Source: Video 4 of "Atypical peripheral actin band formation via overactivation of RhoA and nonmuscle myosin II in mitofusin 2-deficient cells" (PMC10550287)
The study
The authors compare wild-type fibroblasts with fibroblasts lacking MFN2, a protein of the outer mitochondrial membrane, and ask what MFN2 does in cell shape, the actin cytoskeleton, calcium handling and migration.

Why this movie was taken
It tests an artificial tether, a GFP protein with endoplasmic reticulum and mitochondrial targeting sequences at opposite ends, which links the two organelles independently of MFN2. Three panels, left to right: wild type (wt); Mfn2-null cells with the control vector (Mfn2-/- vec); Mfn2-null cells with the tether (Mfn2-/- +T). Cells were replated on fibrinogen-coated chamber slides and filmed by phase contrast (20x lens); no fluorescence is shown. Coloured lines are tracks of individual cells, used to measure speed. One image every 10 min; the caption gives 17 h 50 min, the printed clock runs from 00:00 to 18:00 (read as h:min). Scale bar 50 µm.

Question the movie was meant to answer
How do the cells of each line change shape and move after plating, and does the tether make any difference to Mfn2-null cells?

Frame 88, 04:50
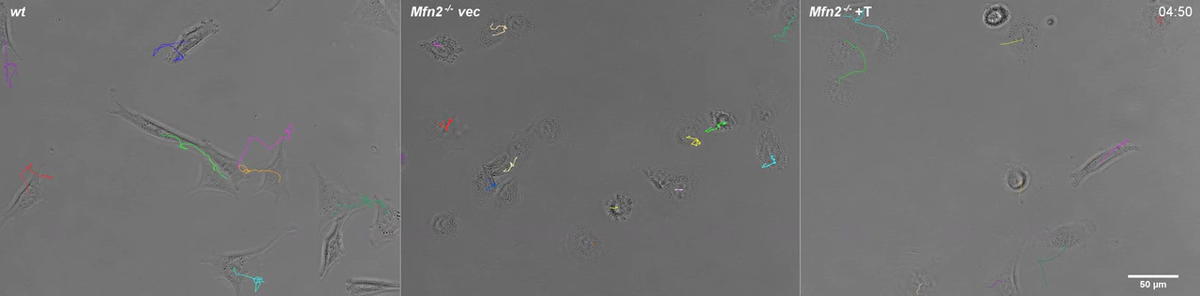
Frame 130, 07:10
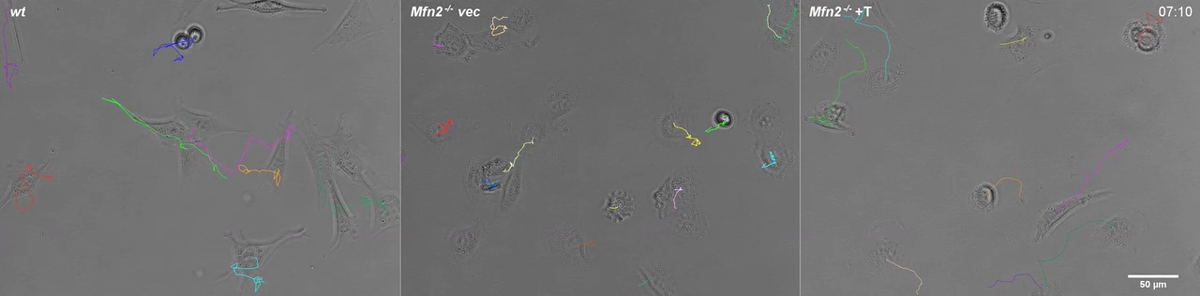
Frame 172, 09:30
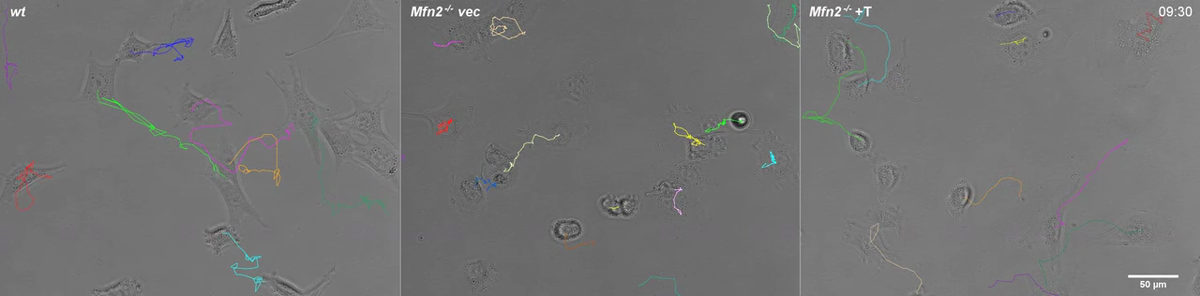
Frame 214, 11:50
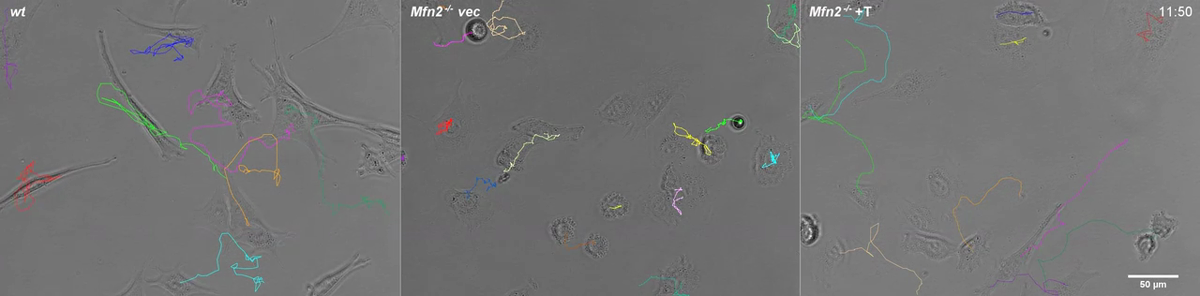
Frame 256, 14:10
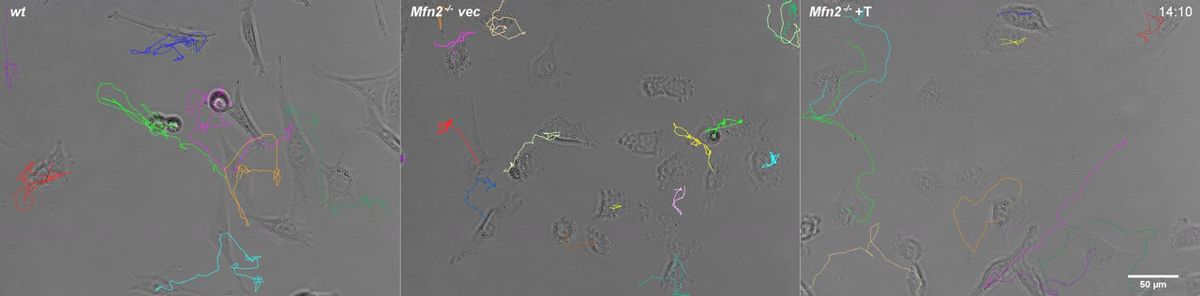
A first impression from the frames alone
Tether cells cover wild-type distances with a different kind of path: smooth arcs instead of shuttling along one axis. Seen: several wild-type tracks are stacks of nearly parallel passes over the same line, with repeated reversals. Several tether tracks are smooth, curved or nearly straight paths that overlap themselves little. Spans are similar, so span or mean speed alone would hide this. Known: reversal requires a new front at the old rear, whereas smooth arcs need a stable front that turns gradually. Inference: the tether may not restore the wild-type programme but produce another motile state, with a persistent front and no strong bipolar axis. Higher crowding in the wild-type field could also cause reversals.

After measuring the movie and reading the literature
Tethered cells wander straighter than wild type here
In one movie, moving null fibroblasts carrying the organelle tether took straighter paths over several hours than the wild-type cells beside them (5 of 7 above all 7 wild-type cells), but they still reverse, and wild-type and MFN2-restored cells in another movie of the paper were about as straight.

What cannot be settled comes first: the tether is filmed in one field only, with no original tracks, measured density match or wild-type-plus-tether control. Cause is therefore untested.

The first reader saw wild-type cells pacing along one line and tether-bearing Mfn2-null cells drawing smooth arcs. Part is real. I rebuilt tracks from the overlays; speeds agree with the published plot. Among cells that moved, tether cells kept more of their 6 h path as net displacement (median 0.47 v 0.33, seven each, p=0.007); 5 of 7 lay above all 7 wild-type cells. Removing time around divisions left the difference. Spans were alike, though tether cells were slower.

The contrast of arcs against shuttling is less clear. Reversals at 30-min lag were 59 of 421 in wild type and 45 of 334 in tether tracks. Long reversals were fewer in tether movers (5 v 13), not significantly, by a counter that missed one visible shuttle; self-overlap did not differ significantly. The green tether cell paces at the left edge and the magenta one retraces its line. Magenta, the straightest over 6 h, is a spindle travelling along its long axis, which contradicts a general loss of the bipolar axis.

Other movies give mixed evidence. Wild-type straightness ranged from 0.24 to 0.43 between fields. The tether field could not be told from wild type in Videos 1 and 2, or from MFN2-restored cells (0.57), though groups are small. Long arcs are plain there and in the published rose plots. Against my reading, the tether field exceeds pooled wild type (p=0.026) and this wild-type field is ordinary (p=0.24). Long reversals per mm were also lower in tether and MFN2-restored panels (1.1, 0.9) than in all six wild-type fields (3.6-4.3), although the fuller tether set gives 2.1. So restored null cells in general may travel differently; that is not specific to the tether.

One wild-type cell turned back where it met or neared a neighbour. That contact caused it is inference.

The paper shows these tracks (Fig. 3F) but plots only speed for the tether (Fig. 3G). It reports unchanged directionality after MFN2 loss, as does the group's neutrophil study with the same tether. Fig. 3 supplement 2 was not opened.

Conclusion: a modest straightness difference in one field, most simply partial rescue within normal variation (about 50%); a restored-line effect is a serious rival (30%), a tether-specific state less likely (10%).

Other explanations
(1) Restored null-line cells, whether by MFN2 or tether, reverse less and go straighter than the wt line, from line background or intermediate contractility (about 30%). For: the two straightest groups (0.57; 0.47-0.49) and the two lowest long-reversal rates in a check (0.9, 1.1 v 3.6-4.3 per mm). Against: one field each, 6 and 5-7 cells; wt Video 2 overlaps in straightness; tether rate rises to 2.1 with all 7 movers.
(2) A tether-specific persistent-front state without a bipolar axis (about 10%). For: straighter at 2-6 h; some cells are crescents or compact and broad. Against: MFN2 re-expression looks the same; the cell with the highest 6 h straightness (magenta, 0.61) is a spindle moving along its long axis; the green tether cell shuttles. Shape was viewed, not measured.
(3) Manual tracking, selection of cells, reconstruction or mitosis (about 10%). Tracks are by MTrackJ and continue through division into one daughter; mitosis-free windows keep the difference, but choice of field and cell is unchecked.

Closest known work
Nearest opened: PMC10550287 (source): same cells and tracks; gives speed rescue, not path shape, for the tether. PMC7491649 (opened by passages): same tether in MFN2-knockdown neutrophil-like cells rescues calcium and chemotaxis; MFN2 knockdown slowed cells without changing directionality; different cell, guided migration. Abstract only: PMC8880509 (fibroblast lines differing in elongation, speed and directionality), PMC3086868 (adhesion and keratocyte shape). Left as new: higher 2-6 h straightness of 7 moving tether cells than 7 wt cells in one field, unreplicated.

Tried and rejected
First tracer jumped between pixels; discarded. First analysis of other movies returned no output; the faster version merged or dropped tracks (5 moving tether tracks instead of 7), so cross-movie counts are approximate. The long-reversal counter is insensitive. The texture estimate of crowding gave implausible ranks (MFN2 panel 0.64, Video 1 0.68) and is not relied on. Mitosis times were marked by eye, and some divisions may be missed.

